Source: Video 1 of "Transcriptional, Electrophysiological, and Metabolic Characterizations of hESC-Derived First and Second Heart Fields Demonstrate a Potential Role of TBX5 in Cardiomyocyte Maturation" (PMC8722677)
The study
The authors differentiate a double reporter human embryonic stem cell line (HES3, TBX5-TdTomato and NKX2-5-eGFP) into cardiomyocytes, sort first heart field-like cells (TdTomato+/GFP+) and second heart field-like cells (TdTomato-/GFP+), and compare their gene expression, structure, mechanics, electrical activity and metabolism.

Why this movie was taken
It belongs to the quantitative phase microscopy experiment, which follows cell mass and motion in living plated cells. The image is label-free; colour most likely codes phase shift, that is local biomass density, from dark blue (background, low) to red (high), but no colour bar is shown. There is one panel, with no printed label, clock or scale bar. The methods give a 20x objective and one image every 10 min for over 2 days; if each of the 300 frames is one time point, the movie spans about 50 h. Which of the two populations is shown, or whether both are, is not stated.

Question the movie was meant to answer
How do the cells and cell clusters move, and how does mass distribution within them change over time?

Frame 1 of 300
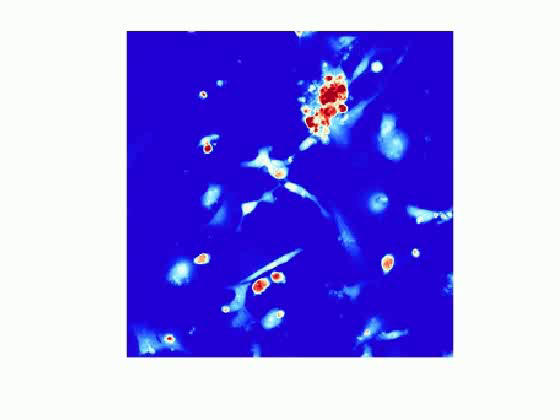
These are human cardiomyocytes differentiated from stem cells and plated sparsely, so each cell must hold itself through adhesions to the substrate and through junctions with whichever neighbours it reaches. In cardiomyocytes generally, integrin adhesions anchor the actin and sarcomere machinery to the dish, while N-cadherin junctions couple neighbours mechanically and help position gap junctions. The balance between these two kinds of grip governs whether cells spread, migrate or pull together into clusters. Phase shift here reports dry mass, largely protein, per unit area, so a cell that rounds up reads as denser without gaining any mass. The experiment will follow how cells move and redistribute that mass over roughly two days.

At the start the population is mixed in shape and contact. One multicellular cluster holds most of the high-density signal, probably because its cells are piled up and rounded, with thin, spread cells extending from its flank. Below it, spindle-shaped and branched cells form a loose chain, joined or nearly joined by fine processes that could carry tension or guide migration. Elsewhere, isolated cells lie flat with low density, while others are small, compact and dense; these may be poorly attached, dividing or dying, which a single frame cannot distinguish. Neither heart-field identity nor beating can be read here.

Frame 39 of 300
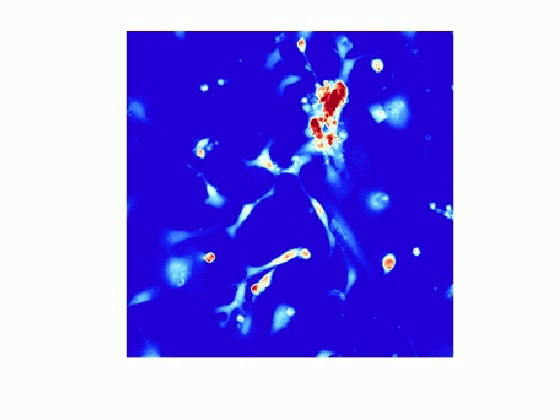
The cells are rebuilding their contacts into a tension-bearing network, over about 6 h if each frame is one 10-min time point. The loose chain now reaches the cluster through a bridging cell. Its two lower arms have become longer and straighter, with mass concentrated in the cell bodies and thin processes between them, as expected if actomyosin pulls against adhesions at both ends. Another fine process links the cluster to a dense cell above it.

Of the paired dense cells I could not classify earlier, at least one seems to be alive: it flattens, rounds up again nearer the tip of the neighbouring spindle cell, then elongates against it. That looks like migration ending in contact, although the brief rounding could also be a division. Its partner elongates too.

The cluster stays in place while its upper part compacts and a low-density gap opens lower down, so its cells are probably rearranging internally. Several isolated cells hardly move, consistent with firm adhesion for the flat ones; the compact ones remain unclear.

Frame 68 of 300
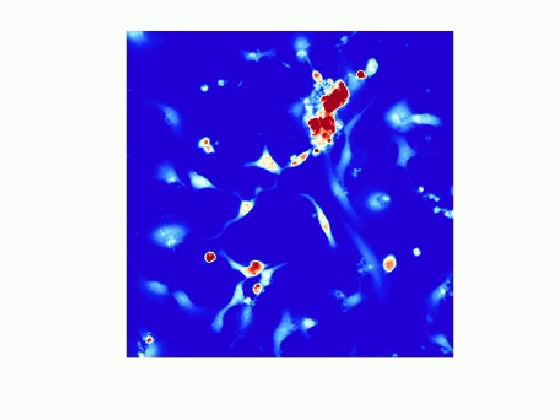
The network is coarsening: cells keep some links, lose others and gather mass into compact bodies. The bridging cell loses its thin connection to the right-hand spindle cell about midway, then becomes short and dense and points into the cluster. The spindle stays extended with its body slightly farther from the lost link, as if its own adhesions hold it; actomyosin pull probably overcame this contact, though active withdrawal could look the same. The left arm keeps its link.

The dense cell above the cluster travels steadily down its fine process until it touches the cluster, showing recruitment. The opposite happens at the cluster's upper right edge: a spindle cell lying against it appears to round into a small dense sphere within about 20 min, then recoils along a fine thread to a pale cell and a compact neighbour within 20 to 30 min more. That speed fits release of its adhesions under tension. The cluster's lower gap closes as its core condenses into two dense lobes. Below the chain, the elongated pair also shortens and rounds, so rising density probably means thickening rather than growth.

I earlier linked flatness with immobility; that now looks too simple, since one flat cell crawls past a stationary compact neighbour while another stays put. Long, thin cells beside the cluster also shift, perhaps a more migratory or non-myocyte type.

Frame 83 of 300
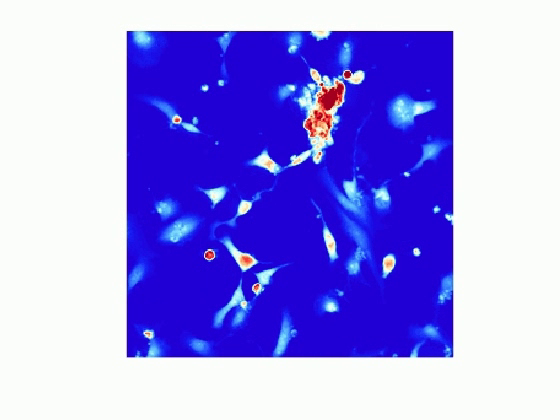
The chain is finding new partners through exploratory processes. Its left arm first reaches toward a flat neighbour, pulls back, then sweeps downward and meets the raised tip of the dense cell below, leaving a curved bridge between two previously separate groups. That cell's body becomes less dense and lies closer to the chain as its arm extends, so it is probably respreading under traction; a junction cannot be confirmed. The reversal from rounding supports thickness, not growth, as the cause of its earlier density.

The cluster's lower lobe also loosens: its densest area shrinks and a small cell moves briefly out from its base, then back. At its upper edge a compact cell and its companion draw in, the companion thickening, so condensation there is not uniform.

The right-hand spindle keeps moving away with its process trailing, which makes active migration likelier in its earlier separation. The compact cell I called stationary now shifts quickly with an elongated cell touching it, so it is probably being carried.

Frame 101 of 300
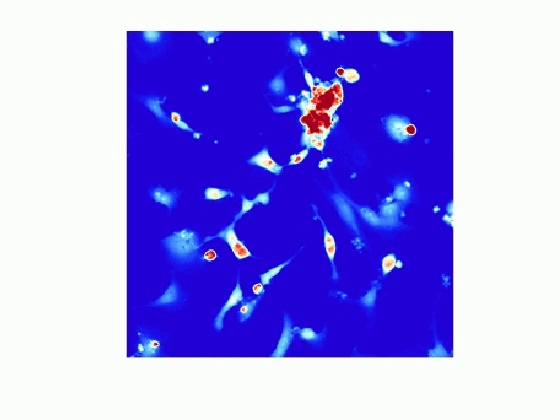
The chain is consolidating its new bridge under tension. The curved link to the dense lower cell becomes a shorter, straighter connection; the lower body shifts toward the chain while the chain cell spreads along the link and its density falls. This strengthens the case for a load-bearing contact, though a true junction is still unproven. A side process now reaches the flat neighbour at left, which the arm had earlier approached.

The cluster's lower lobe re-condenses and temporarily merges with the upper one, then the upper margin loosens. Its earlier loosening was therefore reversible, probably contractile rearrangement rather than dispersal.

Right of the cluster, the flat cell's protrusion collapses, and a dense sphere forms at its edge within about an hour, persisting for two more. This could be a second cell rounding for prolonged mitosis, or detaching or dying; no daughters are visible. Such speed again argues against growth.

The right-hand spindle has stopped moving away and extends a process from its far end, so its migration looks intermittent.

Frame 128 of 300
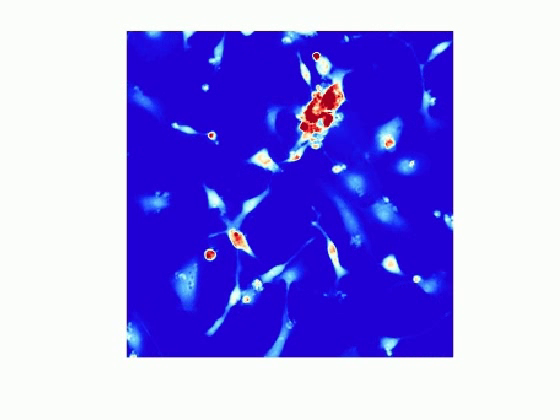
The chain's lower dense cell is becoming a hub, which supports load-bearing contacts being kept while weaker ones are dropped. Its body shifts further toward the chain, and the link shortens until the two cells meet directly while the chain cell straightens. The compact cell to the upper left then extends a process to the same point. The side process to the flat neighbour does not last: that cell crawls away and leaves the process ending free, so this was probably a weak or exploratory contact.

Below, a low-density cell crawls toward the chain's lower spindle, trailing a thin strand that is then lost, as in mesenchymal-style migration. Its identity remains unknown.

The sphere on the flat cell has now lasted over 6 h without daughters and moves with its host, so my suggestion of prolonged mitosis looks unlikely; an attached dying cell or fragment fits better.

The cluster's lobes fuse into one elongated core, then a gap reopens low in it, consistent with continued internal rearrangement.

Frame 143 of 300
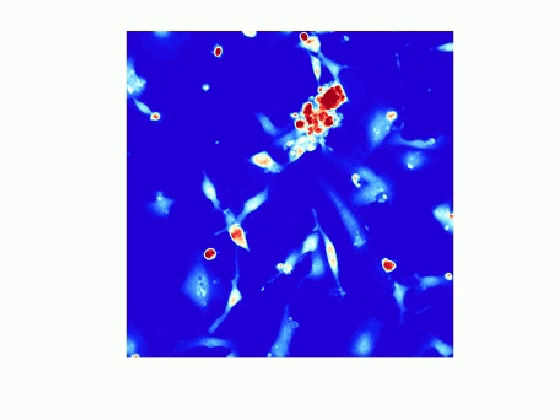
The network is now splitting and re-pairing. The hub keeps its place and contacts, but the chain's lower spindle moves up its own fine process until its body lies against the upper end of the right-hand spindle. A small compact neighbour follows, and a gap opens behind them. Traction along a pre-existing attachment would explain this better than random crawling. The low-density cell beside it moves the same way once its strand to the cell below is lost.

Further right, a compact cell keeps its angular shape and holds out a fine process for about an hour, then loses both and becomes a dense sphere within 10 to 20 min, as a passing pale cell comes up against it. That speed fits sudden loss of adhesion, through mitotic entry, detachment or death; in other cells, detachment alone gives full rounding in about 15 min (PMC10165398). No daughters appear.

The cluster's upper core stays dense while its lower part breaks into separate bodies and pale cells spread from its base. Above, the compact cell and its companion pull away on a stretched link.

The older sphere crosses its flat host and becomes smaller and less dense, further support for an attached dying cell or fragment.

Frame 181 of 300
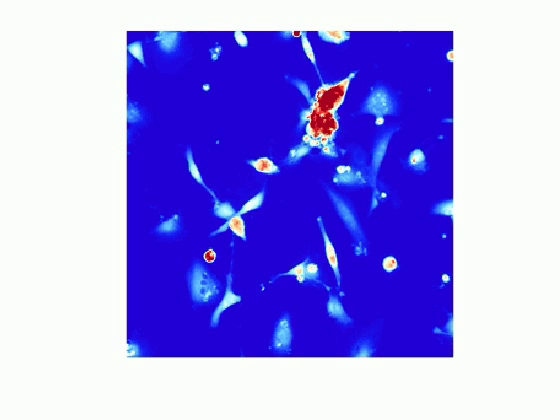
The cluster and the chain part company while the cluster re-compacts. The compact cell at the chain's upper end presses broadly against the cluster's base for about half an hour, then loses contact as the base draws back, and thickens into an isolated lens that only a fine strand still joins to the hub. The cluster's separate lower bodies stay apart for about 2 h, then gather and press against the upper core, and the pale cells at its base draw in. Cohesion and actomyosin contraction probably outcompete both substrate spreading and this outside link. The upper core also draws out a pointed tip, suggesting local traction outward.

The lower spindle's pairing was not stable: it thickens beside its neighbour, slides back down, then stretches a process away on the opposite side. My attachment-guided reading therefore explains, at most, its first move. The hub stays put, but its upper-left partner rounds, then crawls off on a lengthening tether, so that contact bears stretch without breaking.

The sphere at right stays round for over 6 h, loses density and yields no daughters, making mitosis unlikely. A compact cell at far upper left dims within about 2 h into pale fragments, consistent with death and real local mass loss, not just flattening.

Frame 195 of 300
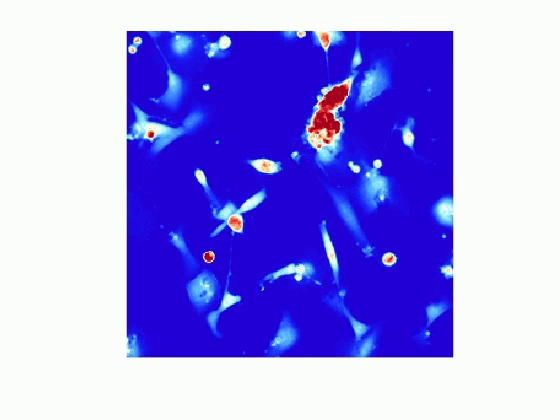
The hub is now pulling its stretched partner back. The upper-left cell holds its extended shape for about 1.5 h, then its far tip lets go and its body shortens and thickens toward the hub within about an hour. The tether outlasted the cell's leading adhesion, so the contact at the hub was probably the stronger grip. The hub's dense cell also rounds, consistent with contraction or less opposing tension.

The cluster's lower part loosens into distinct bodies and then packs together again, another reversible rearrangement. A pale cell on its upper flank appears to move onto the link above, then across to the cluster's pointed tip, while the dense cell beyond keeps a taut thread.

Right of the cluster, the old sphere changes hosts: it leaves the rim of its flat cell and within about 20 min sits on the tip of a passing pale cell, which carries it off. Such a transfer means it was held on the surface, not inside.

Pale cells enter at left, one trailing a long process and another carrying a dense body. A flat cell elongates down to meet a flat neighbour. The lower spindle respreads and loses density, while the two isolated spheres stay round and nearly still, taking no part in this traffic.

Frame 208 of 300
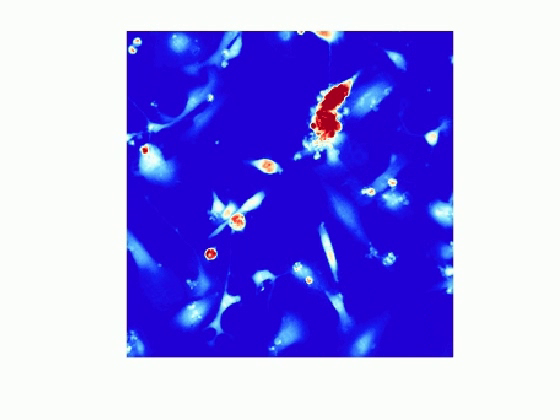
The hub finishes reeling in its partner. Over about 2 h, the upper-left cell shortens along its tether, broadens, then settles against the hub with a new dense spot at the contact, probably where the cells thicken or overlap. The hub itself barely moves, so it remains the better-anchored side.

The isolated sphere at right stays compact for most of the interval, then collapses into pale, granular remnants between one frame and the next, about 10 min. So abrupt a loss of density without any spreading fits terminal membrane rupture or fragmentation, which in other cell types gives the same steep fall in phase mass (PMC6994697), and strengthens the case for death over mitosis. The sphere near the hub persists.

At left, the cell carrying a dense body withdraws its long arms, rounds into a flat sheet and crawls downward; the body travels with it, suggesting attached debris or a dying cell. The arched pair below the hub separates, while pale, lumpy cells spread from the cluster's base although its core stays dense, so compaction and local spreading coexist.

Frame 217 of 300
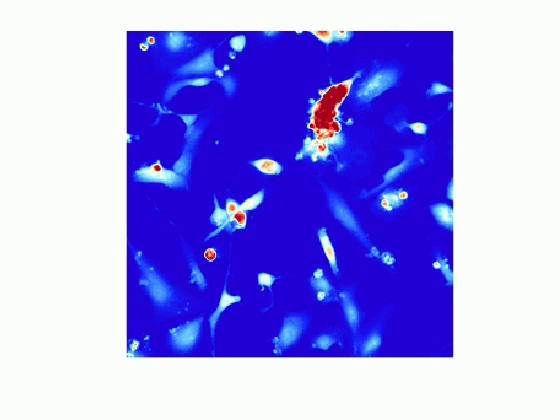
The hub is thickening where its cells meet, which fits contraction after the reeled-in partner settled. Over about 1.5 h the contact spot rounds into a distinct dense body, the adjoining hub cell becomes smaller and denser, and the partner's outer flank narrows. Their combined position hardly changes, so mass is probably being drawn inward rather than made. Below, the branched cell keeps a fine strand running up to the hub, so that side may still be tethered.

The cluster repeats this behaviour on a larger scale: its two lobes merge into one core while a small dense body separates at the base. The dense cell above briefly sends a broad wedge down the thread, then withdraws it within about half an hour.

At left, the cell carrying the dense body meets a pale neighbour and stretches along its lower edge. The dense body shifts toward the cell's middle, and other small spheres at right also travel with pale cells, favouring attached debris or dying cells over independent migrants.

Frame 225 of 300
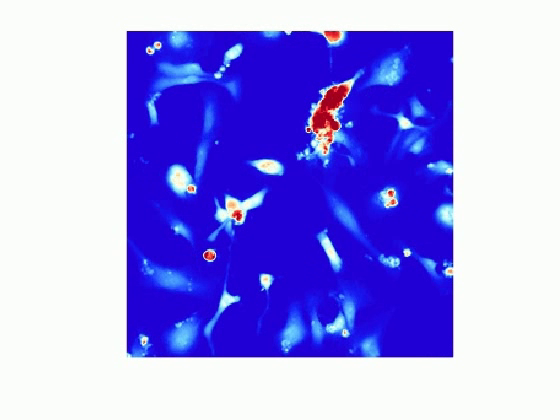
The cell carrying the dense body switches from spreading to rounding. It holds its stretched shape for about 10 min, then pulls in from the neighbour's lower edge within 20 to 40 min and becomes a thick oval, while that neighbour narrows to a strip. Adhesion release plus cortical contraction would explain this speed; mitotic entry by a cycling cell is possible, but no division is visible. The dense body rides to the middle of the contracting cell, then shifts to its edge, beside the neighbour's tip, favouring surface-attached debris or a dying cell over a nucleus. The two small spheres at right likewise come together as their pale host compacts.

The hub's thickening partly reverses: its dense bodies shrink and fade without the hub moving, and the strand below persists, so its tension probably fluctuates while its contacts hold. The cluster's core notches again as its lower end narrows. To its right, a compact cell crawls closer and sends out several processes, probably probing for new adhesions.

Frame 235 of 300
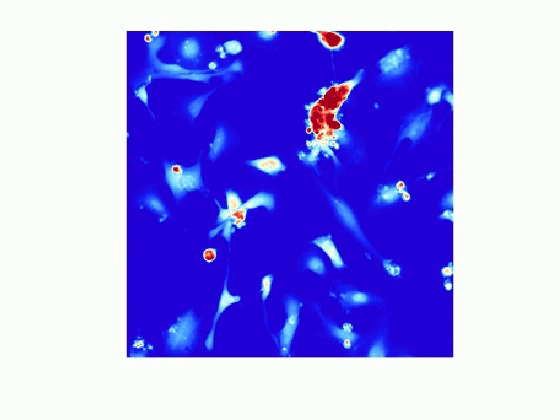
The cell carrying the dense body is rebuilding its adhesions. Over about 1.5 h its thick oval spreads into a paler, angular sheet with drawn-out corners, and no second cell forms. This makes last interval's suggestion of mitotic entry unlikely and favours reversible contraction. The dense body travels around or over the cell to its opposite upper side, further evidence for surface-attached material. The neighbouring strip pulls apart into two pale bodies, probably two overlapping cells, since no mitotic rounding came first.

The cluster's core briefly unites, then its lower half loosens and loses density while pale processes fan from its base, so spreading gains there as the upper core stays compact. The dense cell above edges closer, its thread intact. The probing cell to the right elongates and crawls away, so its earlier approach did not lead to recruitment.

The hub stays anchored as its dense spot pales slightly. Farther down, a ring of pale cells opens and one moves up beside the spindle, while the isolated sphere near the hub remains still.

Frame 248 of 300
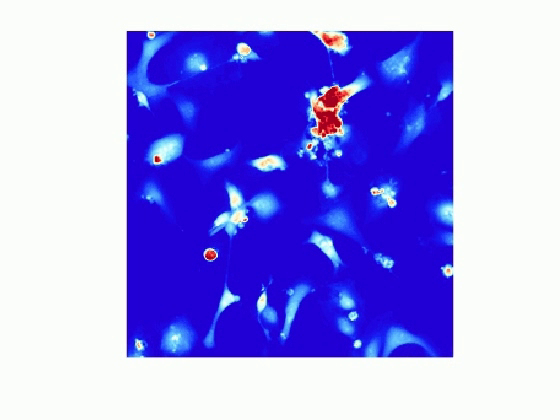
The cluster sends out a cell while its core contracts again, so cohesion and dispersal operate side by side. Over about 2 h, a pale cell crawls from the cluster's base toward the long pale cell below, trailing a process that thins to a taut thread; the tether suggests that its rear attachment outlasts its departure. Behind it, the lower half regains density, reversing last interval's loosening. The dense cell above flattens abruptly at the end, but its link holds.

The cell carrying the dense body completes another contraction cycle: its corners pull in, it narrows to a denser lens, then thickens into an oval. No daughters form, and the body ends at its far edge, again favouring surface-attached material.

The hub's dense spot shrinks to a speck while its right arm rounds into a pale body on a thin neck, probably a distinct cell loosening its hold without letting go. Lower down, the pale cell beside the spindle crawls steadily away and settles against a compact neighbour, so that pairing was transient.

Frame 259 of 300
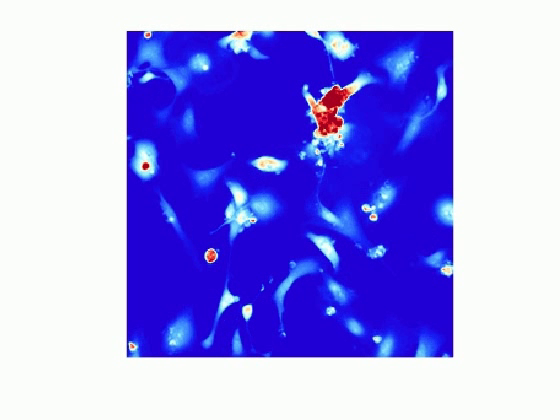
The cell leaving the cluster completes its departure but stays attached. Within about 40 min its rounded body slides down the thread and flattens against the long pale cell below, leaving a long tether that ends up curved. Slack at a lasting attachment suggests that traction has eased, although the thread could also have stuck to the dish along its path. The cluster draws its upper-left flank into a horn while the lower core becomes mottled, so its recent gain in density is again partly reversed.

The dense mass above the cluster comes apart in about 1.5 h into a narrow body that keeps the thread and a broad, pale one beside it. Two overlapping cells separating would explain this; a division cannot be excluded, since the mass had been compact for hours.

At upper left, a flat, sheet-like cell finishes drawing in the long process that ended beside a compact cell, and the process disappears within about 20 min. The compact cell elongates but hardly shifts, so no strong pull on it is evident.

The hub keeps its position and lower strand, but its partner's outer arm thins to a filament as the centre pales, more spreading than contraction. The cell carrying the dense body respreads, then narrows again without dividing; the body returns toward its middle. Below it, a flat neighbour stretches into a long spindle, probably polarising for migration.

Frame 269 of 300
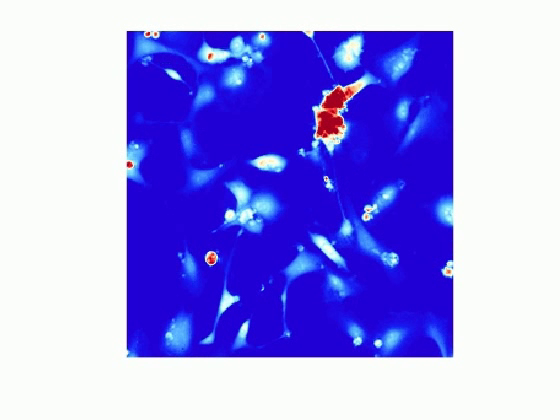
The cluster is contracting again, and the tether to the departed cell is back under tension. Over about 50 min the horn on its upper-left flank shortens into the lower core, which then becomes denser and less mottled, probably by thickening as cells pull together. Meanwhile the curved tether straightens as the pale body at its far end compacts and shifts away from the cluster. The slack I described was therefore temporary, and a thread stuck along its whole path is unlikely. A small dense body leaves the cluster's base and travels down this link with pale material, either a small cell or carried debris.

The hub keeps its place and lower strand while its centre gathers into several rounded, denser bodies, reversing some of its recent spreading.

At left, the long spindle withdraws its upper end and shortens toward its lower side, consistent with rear release during polarised migration. The cell carrying the dense body moves partly out of view, still carrying it. A dense cell entering from above elongates, then loses much of its density within about 30 min; flattening or death could explain this.

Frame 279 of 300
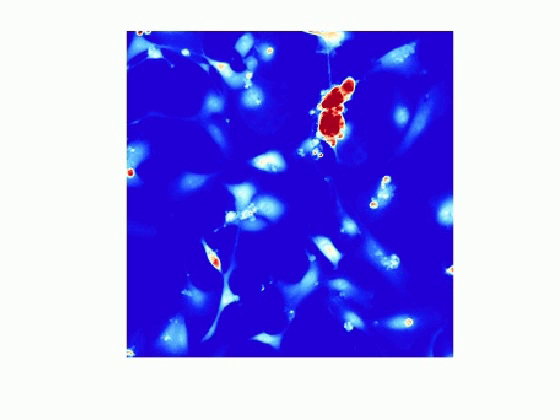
The cluster's pointed tip goes through a cycle of contact, pull and recoil. The broad pale body that had separated from the dense mass above presses onto the tip for about 50 min, then withdraws upward. The tip first stretches after it, then within about 30 min shortens into a dense, round lobe, as expected when stretched, contractile cells lose an opposing load. The thread to the narrow body above holds, but its upper end swings sideways within about 20 min as that body moves back to the pale one, so it is anchored to a moving cell rather than to the dish along its length.

The isolated sphere near the hub is alive: after some 43 h round and nearly still, it elongates within 20 to 50 min into a spindle with a fine process. New adhesion and cytoskeletal spreading probably drive this, so prolonged rounding alone did not mean death.

The small dense body reverses along the tether and returns to the cluster's base within about an hour, so its descent was not a departure. At right, the two small spheres move to opposite ends of their pale host, consistent with attached cargo. The hub and its strand barely change.

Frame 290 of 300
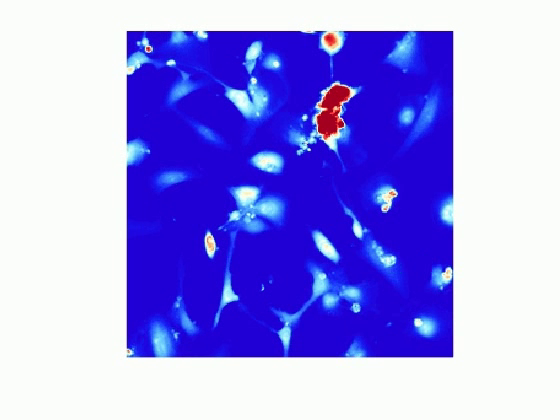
The cluster's recoiled tip is absorbed into its core: within about 40 min the round lobe merges with the upper lobe, while a pale process draws out from the base. The cell mass above, its two bodies together again and still on the thread, rounds from a flat, pale shape into a dense body nearer the cluster within about 40–70 min. Contraction along the link probably drives this, although mitotic rounding is possible; no daughters appear.

The tether to the departed cell finally fails. It bends, breaks up into faint fragments within about an hour and is then no longer traceable to the cluster, while the departed cell draws out a process of its own pointing back along the same line.

The respread sphere near the hub completes one migration step: its body moves up into its own process and shortens into an oval. That supports its being alive, and suggests traction at the front with rear release.

The hub's strand gains a new downstream connection. Two pale cells near the lower edge meet and pull into a Y shape, which a fine thread then joins to the branched cell.

Upper left, a pale cell crawls against a flat neighbour, its trailing process drawn long and straight. The two small spheres at right regroup as their host compacts, again like carried material.

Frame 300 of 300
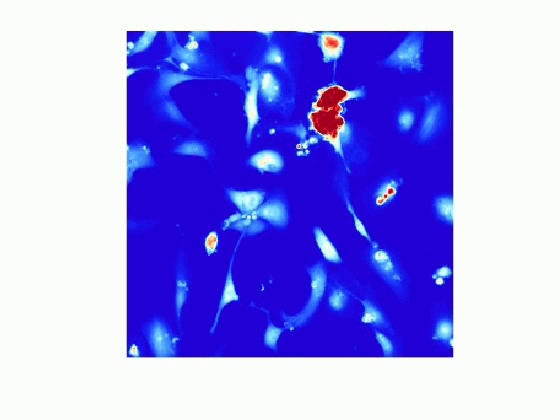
The upper-left pale cell polarises against its neighbour. It separates from the overlap, then stretches over about 1.5 h from a broad wedge into a narrow spindle along the neighbour's edge, with its leading tip drawn down and its rear thread still attached. This fits traction between front and rear adhesions rather than growth.

The dense cell above the cluster flattens into a wedge pointing down its thread, without dividing. Mitotic rounding is therefore unlikely, and reversible contraction fits better. The cluster core stays compact but notched. Its base process and the departed cell's process now point at each other, with a faint veil of thin cytoplasm between them, so contact may be reforming by outgrowth after the tether failed.

The hub's new downstream connection proves short-lived: its thread goes within about an hour, the Y flattens, its right arm becomes a separate crescent, and its stem ends as a detached pale body. The hub and its strand persist. At right, the dense bodies line up as their host elongates, as expected of carried material.

Across the movie, then, a few anchored contacts outlast many exploratory ones. Most density changes in single cells reverse, pointing to thickness. The cluster is the exception: its densest part grows from under half to about three quarters of its area with little change in outline, through compaction, mass gain or both.

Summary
The cells form a network under tension, in which adhesions to the dish and links to neighbours compete and actomyosin contraction probably supplies the pull. Assuming 10 min per frame, the loose chain reached the cluster by about 6 h and lost its right arm by about 9 h. Its left arm gathered around an anchored hub by about 21 h, while the chain was still joined to the cluster; that link broke only at about 25 h. Between roughly 30 and 34 h the hub's outlying partner, already out on a lengthened tether, released its far end and was reeled back in. The cluster stayed near its starting place throughout, repeatedly splitting, merging and drawing out tips, yet ended denser than it began. Near 39–42 h a pale cell left its base but kept a long tether, which went slack, straightened and then failed near 47 h. Around these anchors, paler cells crawled, paired and separated, and cells covered about 17% of the field by the end, up from about 12.5%. Rounding and respreading within tens of minutes to hours shifted density without a clear division. A few cells dimmed abruptly, one within a single frame, consistent with death. Population identity, beating and junction type remained unreadable.

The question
The movie answers this partly. Motion is clear: the cluster barely translates but rearranges internally (frames 1, 128, 208, 259, 300), while single cells migrate intermittently, often along processes or tethers. Hub capture shows in frames 181–208 and cluster departure in 237–259. Mass distribution is clear only qualitatively: density concentrates when cells round or pile up and falls when they spread, for example in the dense-body carrier (217–235) and the cluster's lower lobe (235–259). These reversals favour thickness changes in single cells. Two slower trends do not reverse in the same way: the densest part of the cluster rises from about 45% to 74% of its area with only about 10% more area, and the long-lived sphere near the hub gains about a third in displayed signal while round. Compaction, mass gain or a focus change could each contribute. True mass per cell cannot be read, because the colour scale is uncalibrated and the densest regions saturate it, and without population labels the two heart fields cannot be compared.

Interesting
1. An isolated sphere stayed round and nearly still for about 43 h (frames 7–268), then elongated and moved. It may have been a living, weakly attached cell that regained adhesion. I am fairly confident it was alive, but not why it waited. Viability dye with paxillin and actin reporters would test this.

2. Dense bodies rode on pale cells, one moving repeatedly across its host (frames 208–269), and another passed from one host to the next within about 20 min (frames 181–184). They could be dying cells or debris. Transport is well supported, and the transfer argues that at least that body was on the surface; engulfment of any of them is a guess. Annexin V, a pH-sensitive phagocytosis dye and confocal sections would separate surface attachment from uptake.

3. Some thin tethers outlasted cell separation: one straightened again after slack before it failed (frames 248–285), and another swung with its moving anchor (frames 276–278). They could be retraction fibres, membrane nanotubes or stretched junctions. I am confident they persist for hours and moderately confident they carry load. Laser cutting would test tension through recoil; N-cadherin and actin staining, with dye transfer, would identify the link.

